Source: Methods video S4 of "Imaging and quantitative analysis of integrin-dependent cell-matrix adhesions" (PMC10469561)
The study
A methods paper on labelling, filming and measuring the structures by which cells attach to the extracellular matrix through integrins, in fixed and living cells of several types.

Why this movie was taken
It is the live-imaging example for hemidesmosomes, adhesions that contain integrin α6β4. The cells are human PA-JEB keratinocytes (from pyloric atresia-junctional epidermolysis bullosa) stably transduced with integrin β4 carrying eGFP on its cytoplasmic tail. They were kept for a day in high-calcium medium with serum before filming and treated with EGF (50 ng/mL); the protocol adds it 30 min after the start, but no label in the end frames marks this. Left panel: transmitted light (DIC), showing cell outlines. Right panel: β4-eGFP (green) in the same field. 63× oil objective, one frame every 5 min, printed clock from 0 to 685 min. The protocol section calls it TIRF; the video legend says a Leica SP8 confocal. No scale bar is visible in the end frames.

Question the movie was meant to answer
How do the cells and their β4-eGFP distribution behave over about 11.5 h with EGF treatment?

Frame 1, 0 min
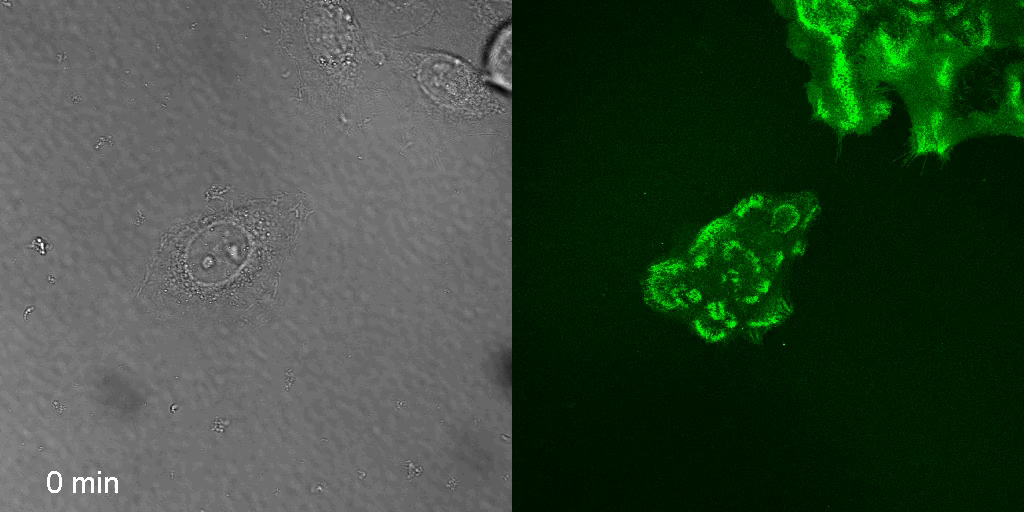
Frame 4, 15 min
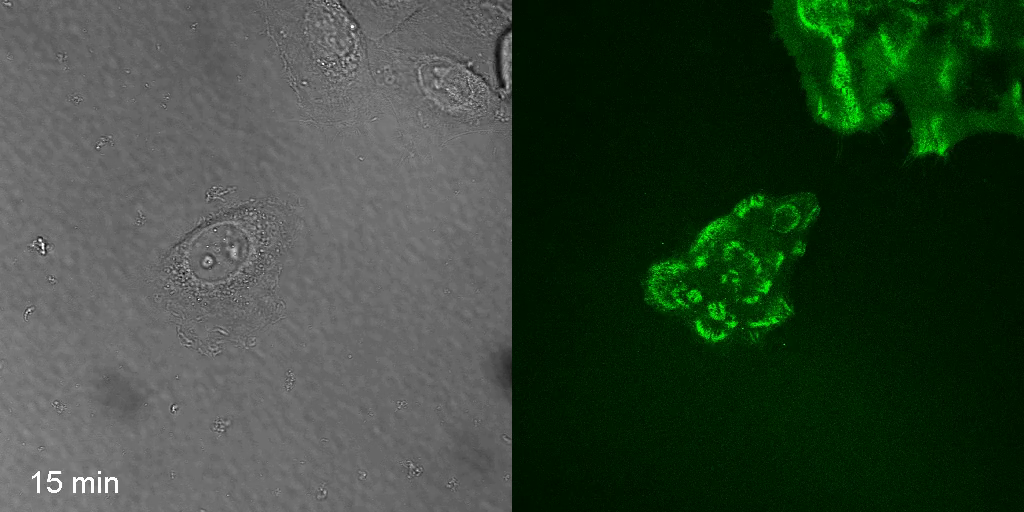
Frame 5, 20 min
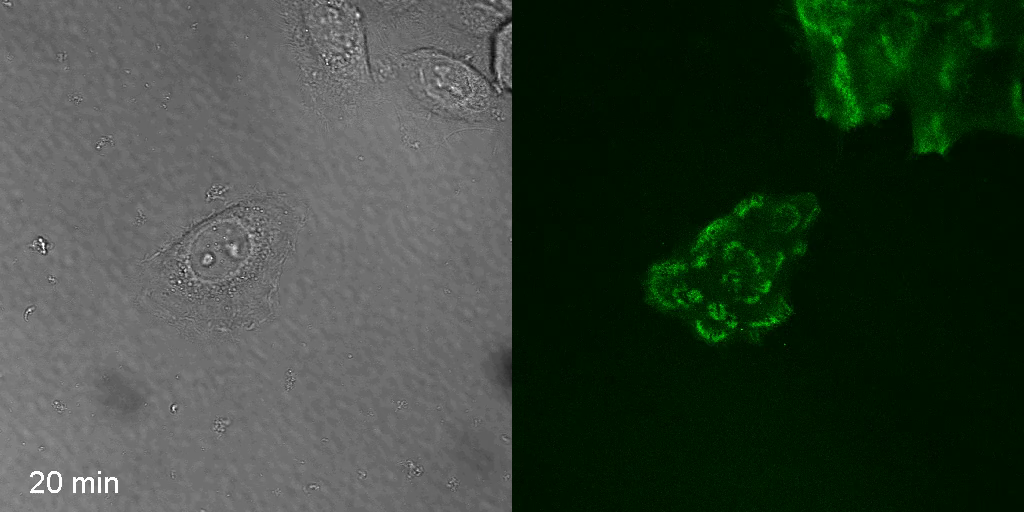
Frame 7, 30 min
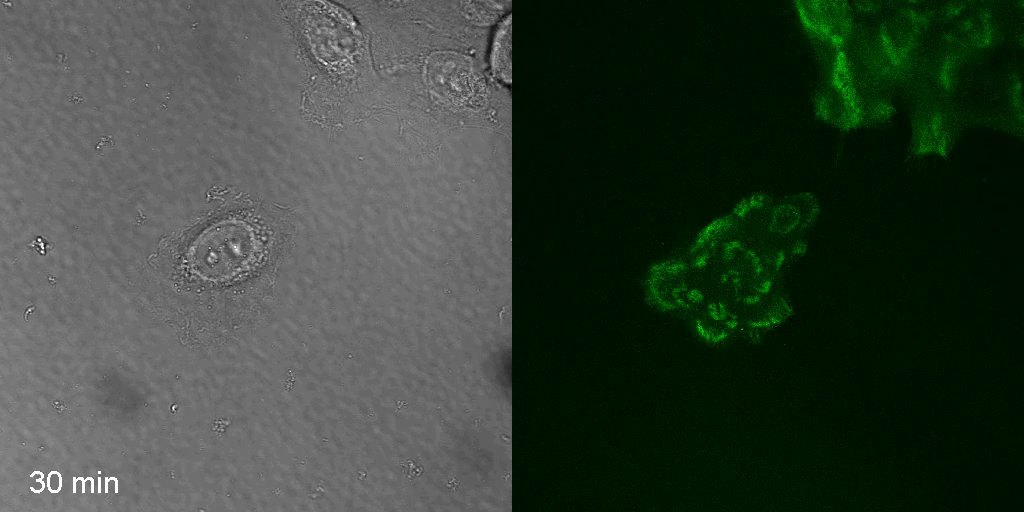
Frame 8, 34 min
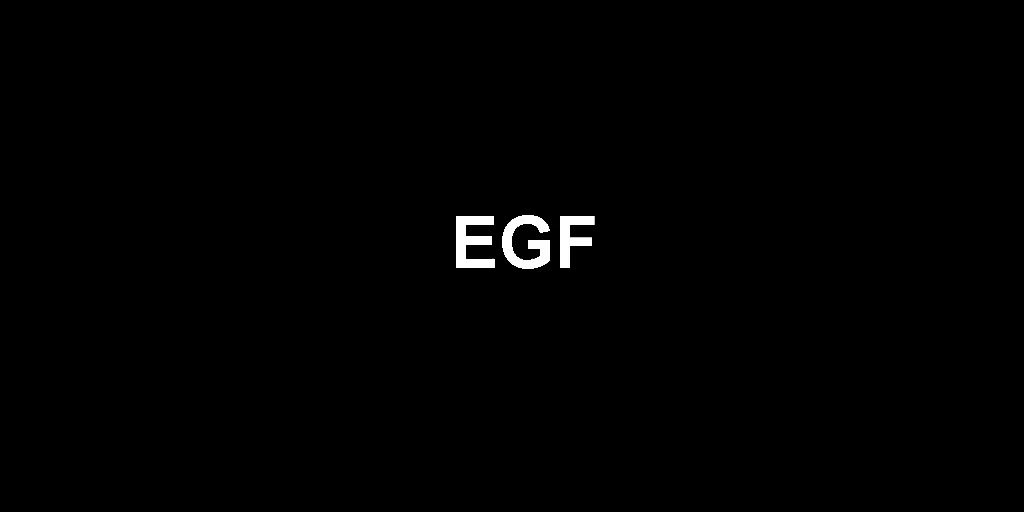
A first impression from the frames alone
One small colony site gains, loses and regains β4 clusters under successive cells. Seen: at 0 min the leading cell has a long β4 band flanked by two patches. The patch beside the notch fades by about 125 min and the cell later leaves. The neighbour's pointed lamella repeatedly ends near that patch's position, its retraction fibres start there at 375-385 min, it builds a cluster there from about 530 min and loses it by 650 min, and the strand cell rebuilds one by 670-685 min. The final foot nearly superimposes on the first. Inference: this site stayed privileged for hours without a dense β4 cluster, which favours a durable matrix mark over leftover integrin more strongly than the ring does. It also seems to pin passing lamellae. Sparse fibres during the gap prevent full exclusion of integrin remnants.

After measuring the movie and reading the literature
Successive cells rebuild one adhesion patch at one spot
In one eleven-hour movie, about four skin cells in turn held one small spot, and the last two rebuilt an attachment patch resembling the first cell's more than the faint threads left between visits, which suggests, but does not prove, that a lasting mark on the surface, perhaps laminin, guides where cells attach.

Keratinocytes grip the dish through clusters of integrin α6β4 on laminin-332 they lay down themselves. Is one small spot at the colony edge reused by successive cells, and does matrix or leftover integrin mark it? Laminin was not imaged and integrin fibres never vanished, so the cause stays untested here.

The reuse is real (one site, one movie), but its history needs rewriting. The field does not drift. Early on the leading cell has a band with two flanking patches. The right patch dims by about a quarter near 125 min but does not disappear; leader and neighbour overlap there. After the leader goes, one lamella of the neighbour holds the eastern part until about 365 min, then withdraws, leaving fine fibres. For about 145 min there is no dense cluster. At 530 min an isolated patch appears, built not by the neighbour but by a cell entering from above. That cell leaves at about 645 min and the strand cell rebuilds the patch within tens of minutes. The final foot matches the first, r=0.89, best at zero shift.

What marks the spot? The last patch follows the first (r=0.84) and not the gap fibres (0.02-0.14); the middle one follows both. With the fibres accounted for, the match to the first patch beats all 348 displaced controls, and it survives restriction to pixels the cells actually cover. Elsewhere in the colony, 33 of 34 vacated cluster blocks were refilled as clusters, against 6 of 68 non-cluster blocks; among those with least remnant, 5 of 6 against 0 of 54. This favours a lasting mark.

Several results cut the other way. Pixels with remnants refilled more often under the middle cell (95% against 43%). The last cell arrived within about 10 min, and the fibres it inherited also predict its patch (r=0.66); allowing for them and for the middle patch, 1.7% of controls do as well. At the lone cell, 8 of 8 vacated cluster blocks refilled, but so did 21 of 53 non-cluster blocks. Blocks belong to a few structures and are not independent. 'Pinning' rests on one lamella.

The source paper's Figure 7 legend already says that laminin-332 patches vacated by the mitotic cell are 'seized' by the migrating one. It does not discuss this site, and its stills end before the rebuilding. Cell-deposited laminin-332 is known to induce β4 clusters in newly plated keratinocytes. This is a new case of a known kind. The test that would settle it is laminin-332 staining at the end of such a movie, checked in the refilled, fibre-free pixels.

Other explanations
1. Integrin or membrane remnants re-seed the patch (about 0.2 as the main cause; a contributing role is likely). For: fibres always present; B's first peaks (377-378,107-111) at the fibre tip (378,107); remnant-positive pixels refill more often; B's withdrawal fibres predict C, r=0.66; most vacated colony cluster blocks kept signal (median minimum 19 grey levels against 4 in non-cluster blocks). Against: gap fibres outside A's patch were poor predictors (19% under B, 0% under C), and 5 of 6 lowest-remnant cluster blocks refilled.

2. Similar cell geometry at the colony edge (about 0.08). For: band and corner are also retained, and could position the arms. Against: B and C come from different sides with different shapes; best alignment at zero shift. Not tested independently.

3. The same cell kept its lamella there throughout: against checks, only fine fibres remain at 385-525 min. Whether those fibres stayed tethered to N1 is unknown.

4. Drift, focus, splicing or bleaching (about 0.02): checks.

5. 'Pinning' of passing lamellae: 1 lamella; cause cannot be told.

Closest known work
Nearest: PMC10469561 (opened), same movie. Same: vacated laminin-332 patches are seized by another cell. What is left as new: a second site with about four occupants in turn, and a measured comparison of first outline with gap fibres.

PMC3341393 (opened): keratinocytes deposit patterned laminin-332, and newly plated keratinocytes form β4-containing hemidesmosome-like structures on cell-deposited but hardly on purified laminin-332. Differs: fixed cells; in the passages read, no site-by-site match between successive cells.

PMC8257581 (opened): MDCK, Caco2 and RPE1 cells leave long-lived footprints; fibronectin and laminin were shown on conditioned lines, and a second batch of cells moves differently on them. Differs: migration, not β4 patch shape.

PMC8657402 (opened): keratinocyte migration trails are rich in laminin-332. Supports laminin staying after cells leave.

PMC10431708 (not opened; abstract): membranous tracks anchored by β5 integrin guide cancer cells; a precedent for the remnant rival.

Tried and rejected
- Drift as the cause of superposition: rejected.
- First remnant threshold (36) was contaminated by the bright corner; replaced by local bare ground, 7-8 grey levels. First noise estimate (22) overlapped the lone cell; replaced by 1.4.
- Cell coverage as the whole reason for the refill difference: tested and rejected.
- Lone-cell footprint as a repeat: weak and mixed. Correlation with the early pattern is 0.16-0.25 soon after the takeover and 0.57 at the end; the pre-arrival pattern gives 0.30-0.34 at the end; negative partials are suppression effects between collinear images; frames 49-51 include A's front. A check's version used frames after A had arrived and is not relied on. Blocks: 8 of 8 against 21 of 53.
- A check's relative criterion gave 33 refilled and 2 not, of 35 vacated, over the whole field; 36 blocks never dropped below 25% and do not test the claim. A check used an absolute criterion.
- Other movies: no hemidesmosome label.

